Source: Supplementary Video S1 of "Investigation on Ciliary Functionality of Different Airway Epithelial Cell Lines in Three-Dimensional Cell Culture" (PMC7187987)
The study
The authors grow human airway epithelial cell lines or primary airway epithelial cells together with human airway fibroblasts under airlift conditions, on decellularised porcine small intestinal submucosa (SIS) or on transwell inserts, and examine tissue morphology and the function of kinocilia (motile cilia).

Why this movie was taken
It is the functional recording of a model made with the cell line HBEC3-KT and fibroblasts on SIS, cultured for 21 days. The model was pinned in a dish, submerged in culture medium at 37°C, and its apical surface was viewed with a 20x or 40x water immersion objective (which one is not stated). Single greyscale panel; no fluorescent marker is described for these recordings. The original recordings were 1000 images at 100 images per second; this file has 101 frames, and whether it keeps that frame interval is not stated. No clock or scale bar is visible in the frames supplied.

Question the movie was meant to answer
Is there ciliary movement on the apical surface of this model and, if so, where, how fast, and with what directional pattern?

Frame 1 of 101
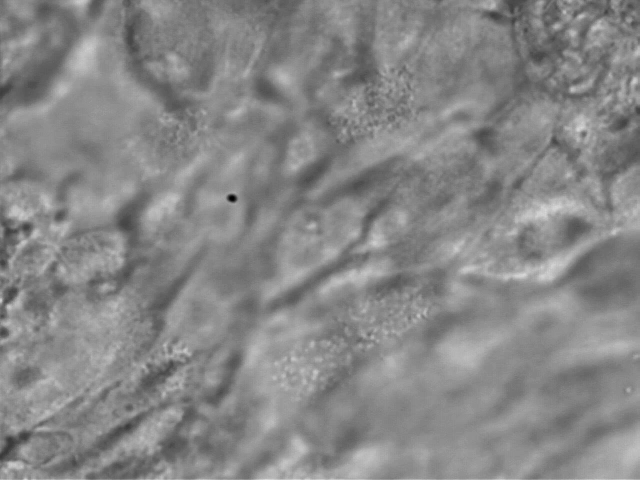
This is a bronchial epithelium rebuilt from HBEC3-KT, an immortalised human line with basal-cell character, grown over fibroblasts on a collagen-rich intestinal matrix. In airway epithelia generally, air exposure pushes some basal progeny to become multiciliated: they switch on the FOXJ1 programme, multiply centrioles and dock them apically as basal bodies, each templating a 9+2 axoneme. Dynein arms spend ATP to slide neighbouring doublets, bending the cilium in a power and a recovery stroke, typically around 10 Hz or more at 37°C. Transport of mucus also requires aligned basal bodies and coordination between cells. The recording tests whether these cells reached that functional stage by day 21.

The frame, whose contrast comes from unlabelled refractile structure, suggests sparse, uneven differentiation. Several separate, finely stippled patches, roughly the size of single cells or small groups, lie among smoother areas; they are probably ciliary tufts seen end-on, though microvilli or granular cytoplasm could look similar. The smoother neighbours are probably non-ciliated, and the uneven focus fits a surface that is not flat. Coarsely granular, vesiculated clumps near the margins may be rounded or degenerating cells. A single frame cannot show beating; rapid, repeating motion confined to the stippled patches would identify motile cilia.

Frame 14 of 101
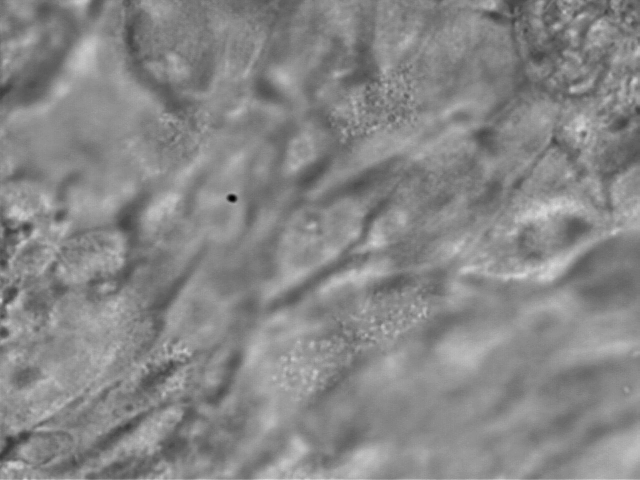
The multiciliated cells are beating. The fine speckle in the separate stippled patches rearranges from frame to frame while the surrounding borders and smooth cells hold still, so this is local motion of apical structures, not drift of the tissue. That strengthens the earlier reading of these patches as ciliary tufts; passive microvilli or cytoplasmic granules would not normally reshuffle this fast. Dynein-driven bending probably carries the shafts and tips through focus, changing their contrast.

In the central pair of patches, the dark-and-bright texture of the upper one changes most, especially where the two meet, and the pattern of frame 3 returns at frame 14. That is a cycle of about eleven frames, or roughly 9 Hz if 100 images per second were preserved. Many bright points in its neighbour keep their places, perhaps because focus there lies nearer the ciliary bases.

The tuft on the other side of the smooth central cells beats too: its whole texture shifts around a small loop once during these frames. Many cilia of that cell must therefore move together, and the loop may reflect different outward and return paths of the tips. A small particle far from the tufts barely moves, so transport is not demonstrated.

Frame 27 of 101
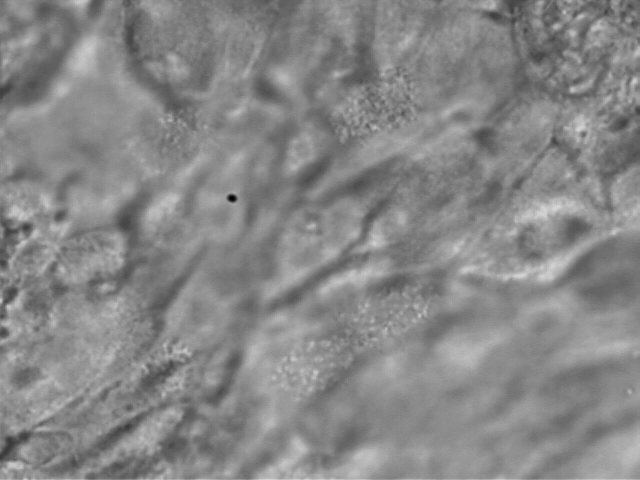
The multiciliated cells keep beating in a regular cycle, as expected of axonemes with a steady ATP supply. In the upper cell of the central pair, dark flecks gather where the two tufts meet, give way to a paler, bright-dotted texture, then return. Frames 14 and 16 find their match at about 25 and 27, so the eleven-frame cycle now has support from more than one phase. That still means about 9 Hz only if the 100 images per second were kept.

The tuft across the smooth cells goes round its small loop again, in the same turning sense, but takes about twelve frames. These two cells therefore seem to run at slightly different rates. The tuft nearer the top also reshuffles its stippling, but no earlier pattern clearly returns, so its rate cannot be read. The lower central tuft again keeps many bright points in place, consistent with focus near the ciliary bases.

Smooth cells between tufts stay still, so active beating remains patchy. A small particle far from the tufts creeps only slightly, which could be passive drift; no directed transport is evident.

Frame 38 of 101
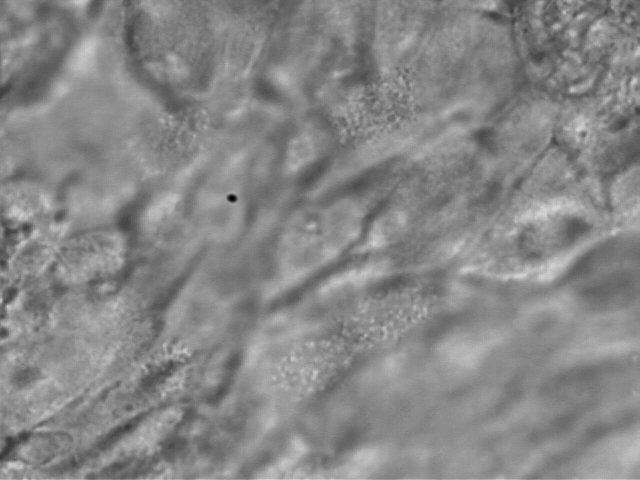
The multiciliated cells keep cycling. Between 27 and 28 all the tufts change at once to unrelated patterns while the surrounding tissue stays put, so the recording probably skips time there, and no beat can be timed across that step. In the central pair, the tufts are pale and bright-dotted at 27, while by 36 to 38 dark flecks have returned where they meet. What follows the skip is barely one cycle, too little to test the period again.

The tuft on the other side of the smooth central cells goes round most of another loop from 28 to 38, in the same sense as before. A repeated loop fits tips that travel out on the power stroke and come back by a different path, as seen for isolated tracheal cilia (PMC6197291), although a more rotary beat would look similar. Beating therefore involves several separated cells, as expected if differentiation is scattered. In the tuft near the top, dark dots rearrange within a fixed outline, probably as shafts and tips pass through focus.

The intervening cells hold still. The distant particle has crept a little farther away from the tufts and faded, perhaps by leaving focus; such slow movement could be weak flow or passive drift. No travelling wave is evident.

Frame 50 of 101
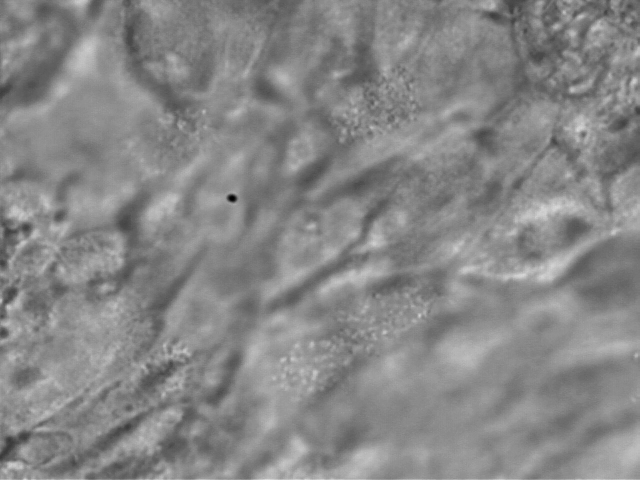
The multiciliated cells continue rhythmic beating, so their axonemes are still turning ATP into bending without visible fatigue. In the upper cell of the central pair, the dark flecks of 38 yield to sparser dots at 42, are denser at 44, and have largely cleared again by 50. All the tufts change abruptly between 43 and 44 while the tissue around them does not, so time was probably skipped again and this sequence cannot be counted as one continuous cycle. The lower cell keeps most of its bright points; what changes there changes more slowly.

The tuft across the smooth central cells still runs at about twelve frames per beat: frame 42 resembles 30. Its likeness at 42 and 50 spans the skip and gives no period. It remains slower than the upper central cell, so the two are probably not locked together. By contrast, the stippled rim near the elongated cells at the lower margin changes little, so it may be immotile projections or surface texture rather than beating cilia.

No travelling wave emerges. The fixed black spot is probably on the optics, or stuck, and says nothing about flow.

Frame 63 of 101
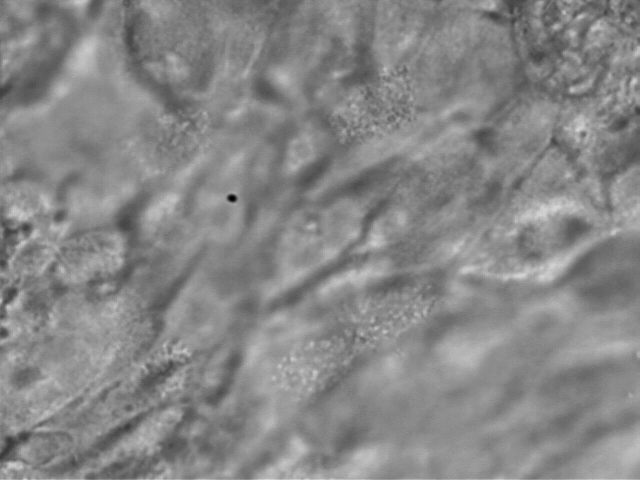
The multiciliated cells continue beating through this interval, so axonemal bending remains sustained rather than a brief twitch. In the upper cell of the central pair, the sparse dots of 50 give way to a denser mix of bright and dark points at 54, thin out by 59 and are dense again by 63, probably because shafts and tips sit at different depths in their stroke. The pattern of 52 returns at 63, so the cycle is still close to eleven frames.

The tuft across the smooth central cells also stays regular but slower: 47 returns at 59, and 50 and 51 at 62 and 63, about twelve frames later, again with its texture moving round a loop in the same sense. Two nearby ciliated cells thus keep different rates, roughly 9 and 8 Hz if the frame rate was kept, as expected of oscillators that are not entrained by each other. The tuft near the top reshuffles within a fixed outline, while the smooth cells stay still.

Far from the tufts, two small particles shift only slightly and not in the same direction. That suits Brownian motion or weak local flow better than organised transport.

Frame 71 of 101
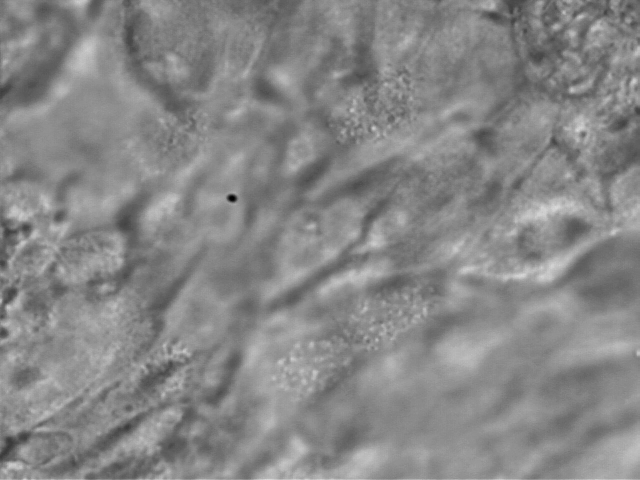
The multiciliated cells keep beating, with no sign of failing axonemal drive, but all tufts change together between 63 and 64 while the tissue holds still, so time was probably skipped once more. The frames after that cover less than one beat.

In the tuft near the top, the fairly even stippling of 63 becomes a cluster of bright points along the side facing the smooth central cells by 70 to 71, while the opposite side stays finely dark-dotted. Cilia within this one cell are therefore probably at different stroke phases or heights, although a tilted apical surface could produce the same contrast.

The tuft across those smooth cells shows bright points around 66 to 68 and is duller again by 71, so it still cycles, but not necessarily in step with the top tuft. In the upper cell of the central pair the dots are sparse at 66 and dense again, with dark flecks at the junction, by 71; the pattern of 71 does not match that of 63.

Smooth cells stay still. One of the two distant particles is gone after the skip, probably by leaving focus, so transport remains undemonstrated.

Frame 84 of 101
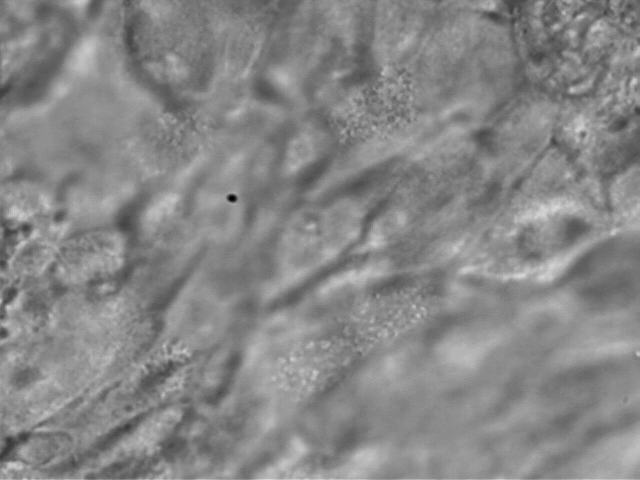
The multiciliated cells run through a little more than one further beat, so dynein-driven bending continues at a steady pace. In the upper cell of the central pair, the dense dots and dark flecks of 71 thin out by 73 to 77 and are dense again at 80 to 82. The pattern of 71 returns at 82 and that of 73 at 84, which keeps the cycle at about eleven frames.

The tuft across the smooth cells again takes about twelve: frame 84 resembles 72 and frame 80 resembles 68. The tuft near the top keeps changing as well: bright points on its side facing the smooth cells at 71 soften by 77, and by 84 it is more evenly dark-dotted. This change supports stroke phase, rather than a fixed apical tilt alone, as a cause of that contrast. Its patterns do not recur clearly, perhaps because its cilia are less in step with one another or lie at several heights.

The smooth cells stay still. Far from the tufts, one faint particle is visible again, perhaps drifting back into focus; it gives no evidence of directed transport.

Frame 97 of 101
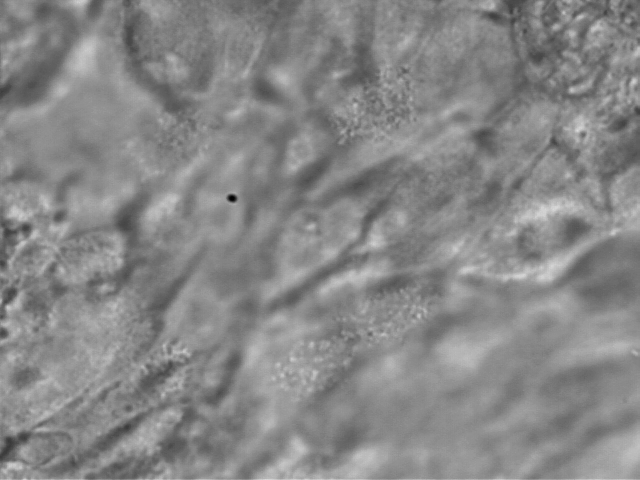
The multiciliated cells go on beating almost to the end of the recording, so axonemal bending is sustained in the scattered tufts while the tissue around them stays still. In the upper cell of the central pair, dark flecks crowd the junction of the two tufts at 88 to 91, are sparse at 95 and lie there again at 97. In the tuft near the top, the even dark dots of 84 give way by about 95 to 97 to some bright, partly elongated points on the side facing the smooth cells, probably as shafts lean so that more of their length lies in focus.

Patterns eleven frames apart in the upper central cell, and twelve apart in the tuft across the smooth cells, match only weakly here. The cilia of each cell may not retrace exactly the same path or keep perfect step. About 9 and 8 Hz therefore remain estimates, conditional on frame rate.

Far from the tufts, one particle fades with little displacement, probably by leaving focus, while the other drifts slightly toward the tufts. This model shows local ciliary beating, but no directed transport.

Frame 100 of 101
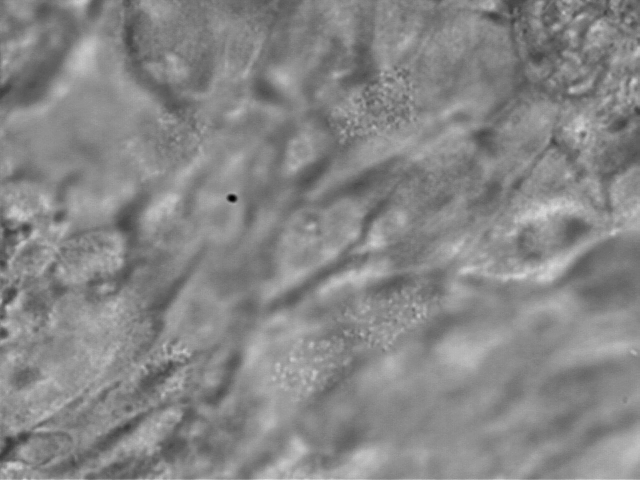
The multiciliated cells are caught partway through another beat, and separate tufts change texture within only three frames, about a quarter of a cycle. In the upper cell of the central pair, the dark flecks where the tufts meet at 97 are not lost: bright and dark points stay dense there through 99 to 100 but in new places, as expected if tips and shafts sweep past one another through the focal plane. The tuft near the top rearranges within its outline, and its dark dots become somewhat fewer. The tuft across the smooth cells also reshuffles but stays low in contrast, probably because fewer of its cilia are in focus at this phase.

The stippled rim near the elongated cells again holds still, supporting immotile projections or surface texture. A distant particle regains contrast with little displacement, so it probably moved in depth. The recording ends with sustained, patchy beating and no visible directed transport.

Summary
This bronchial epithelium, rebuilt from HBEC3-KT cells, carries a few motile tufts among smooth, probably non-ciliated cells. In motile cilia generally, dynein arms spend ATP to slide axonemal doublets and bend the shaft. Here that bending probably carries shafts and tips through focus, so each tuft's unlabelled stippling keeps rearranging. By frame 14 the tufts were visibly active, and they kept beating to frame 100. All tufts changed abruptly at 27–28, 43–44 and 63–64 while the tissue did not, so time was probably skipped there and the record spans more than 100 frame intervals.

In the upper cell of the central pair, patterns returned about every eleven frames (3 and 14, 16 and 27, 52 and 63, 71 and 82). The tuft across the smooth cells repeated about every twelve (30 and 42, 50 and 62, 68 and 80), its texture moving round a small loop in one turning sense. The tuft near the top reshuffled without a clear repeat, and the lower central cell changed little and slowly. Smooth cells held still throughout, and distant particles crept slightly or faded in and out of focus.

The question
The movie answers this partly. Ciliary movement is clearly present: stippled patches reshuffle while their surroundings stay still. It is confined to scattered tufts, namely the central pair (clearest in its upper cell), the tuft near the top and the one across the smooth cells.

Speed can be read in two tufts: about 10.8 frames per beat in the upper central cell and 12.2 in the tuft across the smooth cells, or about 9.3 and 8.2 Hz if the original frame interval was kept, which is not stated. That lies around the 9 Hz cited as the lower limit for normal human airway (PMC7873972). Direction is only partly answered. The loop shows that many cilia of one cell move together, and the upper central cell turns the same way less clearly; neither gives a direction of the power stroke. No travelling wave or organised transport was visible, but end-on viewing could hide them.

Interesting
First, two ciliated cells kept different periods in every continuous stretch. They probably beat independently, perhaps because too few ciliated neighbours lie close enough for hydrodynamic coupling. Confidence in the difference is fairly high, in its cause low. Per-tuft frequency and phase analysis of the full 1000 images would test it.

Second, the looping texture probably reflects tips taking different paths in the power and recovery strokes, as in isolated tracheal cilia (PMC6197291); a rotary beat is the alternative. Confidence is moderate that the motion loops, low for why. Side-on imaging, or beads on the surface, would decide.

Third, the stippled rim near the elongated cells held still throughout. It may be microvilli, immature or immotile cilia, or surface texture. Confidence in its stillness is high, in its identity low. Staining this mapped area for acetylated tubulin, DNAH5 and ezrin, or electron microscopy, would separate these.

Fourth, the lower cell of the central pair kept many bright points in place beside its livelier neighbour, and its slower changes showed no repeat. Focus near the ciliary bases is the likelier explanation; shorter or weakly beating cilia in a less mature cell are possible. Confidence is low. A focal series, then staining for basal bodies and cilium length, would decide.

